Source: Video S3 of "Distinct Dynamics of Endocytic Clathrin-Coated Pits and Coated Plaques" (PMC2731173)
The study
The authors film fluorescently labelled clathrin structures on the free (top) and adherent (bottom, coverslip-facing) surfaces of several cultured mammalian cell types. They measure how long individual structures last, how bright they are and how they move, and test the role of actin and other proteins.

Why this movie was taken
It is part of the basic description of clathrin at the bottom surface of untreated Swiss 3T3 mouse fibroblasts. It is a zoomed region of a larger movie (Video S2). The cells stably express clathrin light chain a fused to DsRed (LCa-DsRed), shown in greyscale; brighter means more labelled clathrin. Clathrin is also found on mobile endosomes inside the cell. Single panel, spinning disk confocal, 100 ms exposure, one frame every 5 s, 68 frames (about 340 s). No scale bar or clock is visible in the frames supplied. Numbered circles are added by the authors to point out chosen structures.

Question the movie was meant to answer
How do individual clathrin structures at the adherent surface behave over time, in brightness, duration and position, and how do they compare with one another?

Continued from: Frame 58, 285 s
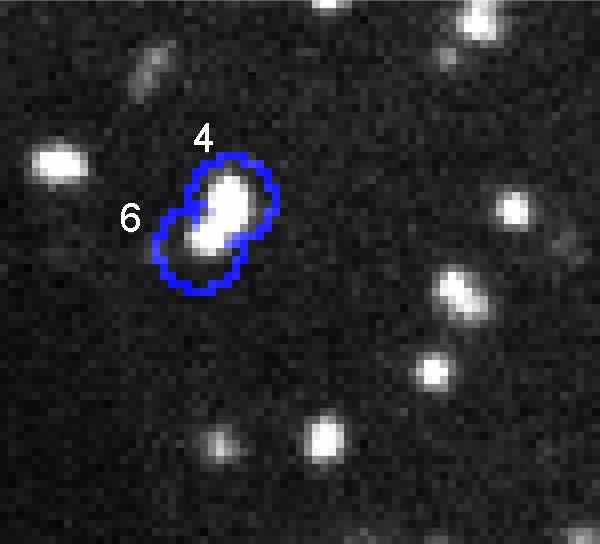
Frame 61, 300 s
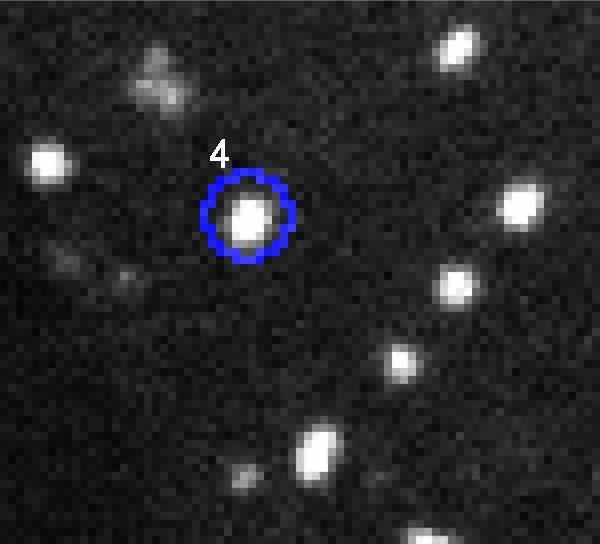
Coat 6 has come to an end, leaving 4 as a compact coat. The joined structure notches into two unequal lobes at 290 s, and by 295 s only 4 remains, with no obvious matching gain. My reading that 4 and 6 had joined into one lattice is therefore weakened. Scission of 6 with uncoating or inward movement after about 70 s fits well, but saturation in 4 could hide clathrin that merged into it.

The far-left coat shows a departure more directly. It splits into two bright spots at 290 s, and one moves steadily away, dimming at 295 s and nearly gone by 300 s, while the other stays. A budded vesicle probably travels off while losing its coat or leaving focus; an endosome pulling away could look similar.

In the pair at the right, the lower member dims at 290 s and is gone by 295 s, another partial loss. At upper right, two spots exchange LCa-DsRed, then close into one, suggesting merging.

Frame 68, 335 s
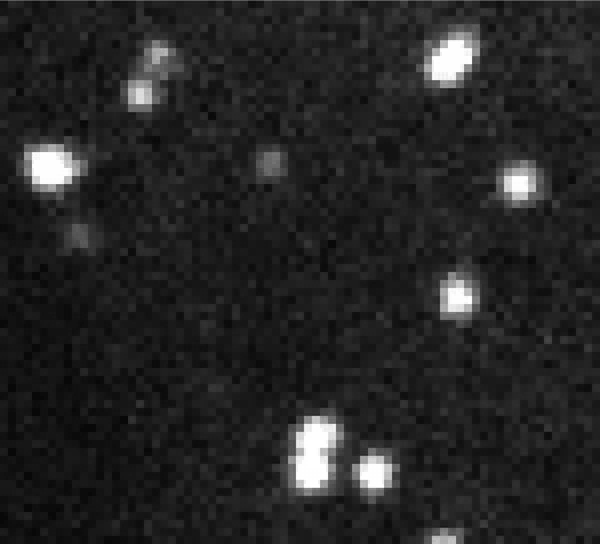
Coat 4 has reached the end of its long residence: its LCa-DsRed is still saturated at 310 s, it spreads and extends a dimmer lobe to one side at 315 s, only a dim spot slightly displaced remains at 320 s, and nothing is left there by 325 s. The lobe suggests that the lattice broke up or shed a piece just before the final loss. Scission followed by uncoating or inward movement fits, and no neighbour gains obvious matching clathrin. Clathrin therefore stayed at site 4 for nearly 300 s, against about 65-70 s at 5, but repeated partial losses and joining suggest several rounds of assembly and budding rather than one slow pit. A faint spot more than one spot-width away is clear from 325 s and brightens in place, so a nascent coat is likelier than a shifted remnant.

Elsewhere, turnover continues. A faint spot beside the large lower structure grows in about 30 s into a bright, compact one, nearly in place, as expected of assembly, while that structure becomes two-lobed by 335 s. The lowest of the three compact spots at the right is lost by 310 s. Near the upper left, a signal that is bright at 305 s and much dimmer at 310 s is probably a passing endosome, whereas a dimmer neighbour gradually brightens.

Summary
Clathrin triskelia assemble on adaptor-bound membrane, help shape a pit and are stripped off after scission. LCa-DsRed reports only the clathrin, so scission itself is inferred here. At the fibroblast's adherent surface, coat 5 gave the plainest cycle: a faint signal at 175 s, gradual brightening nearly in place and abrupt loss by 245 s. Other circled structures interacted with neighbours. Structure 1 disappeared by 70 s as adjacent 2 brightened, although about a third of their joint signal was lost. Structure 2 resolved into 2 and 3 by 115 s; 2 was gone by 125 s and 3 by 255 s, when its neighbour grew. Structure 4 appeared around 25-35 s, lost part of its clathrin at 115 s, lengthened and shifted, then vanished by 325 s. Structure 6 arose beside it at 225 s, formed a continuous rod with it by 270 s and was gone by 295 s. Uncircled structures matter too. One large structure moved about four radii, mostly between 15 and 40 s, then stayed nearly in place until about 210 s, splitting, rejoining and shedding clathrin. That long stay in the adherent plane suits a surface lattice at least as well as an endosome, as does its presence in the wider view (Video S2) at least 75 s before 0 s.

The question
The movie answers the question partly. Clathrin structures on the same adherent surface differ widely in duration, from about 65-70 s (5, 175-245 s; 6, 225-295 s) to 140 s (3, 115-255 s), nearly 300 s (4, 25-325 s) and the whole 335 s for an uncircled structure at the right. Brightness may rise smoothly (5) or wax and wane (4 and the uncircled long-lived structures), but circled structures usually end within one or two frames. Positions range from nearly fixed (5) to drifting and reorienting (4), with apparent splitting (2/3, 115 s) and joining (4/6, 270 s). Saturation prevents full comparison of brightness. Without adaptor, cargo or scission markers, the movie cannot separate surface coats from endosomes, fusion from abutting coats, or budding from departure out of focus.

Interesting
1. Clathrin repeatedly appears within the same small area: 1, 2 and 3 succeed one another, and 6 arises beside 4. A persistent adaptor, lipid or cargo patch could seed successive coats. Moderately confident for succession, low for mechanism. Test whether AP-2 or PI(4,5)P2 reporters persist between coats, and whether recurrence exceeds chance.

2. Long-lived structures lose clathrin partially and regrow nearly in place: 4 after 115 s, the spot above site 2 after 75 and 145 s, and the structure at the right, which falls by about three quarters from 175 to 195 s and recovers fully by 255-270 s. Vesicles may bud from an enduring lattice; other work reports non-terminal scission at long-lived structures [PMC5511353]. The losses occur at different times, so a shared focus change does not explain them. Confident of the intensity changes, less so of budding. A pulsed-pH assay with transferrin receptor-pHluorin, together with dynamin-2, would show whether drops coincide with scission.

3. Paired structures move in a coordinated way: 2 and 3 swing about each other at 115-120 s at constant spacing, and 6 swings beside 4 at 280-285 s without separating. A shared membrane patch or linked lattice, perhaps pushed by actin, could explain this; branched actin can push on and split flat lattices [PMC9576739]. Low confidence. Fast TIRF-SIM with actin labelling and acute latrunculin would test it.

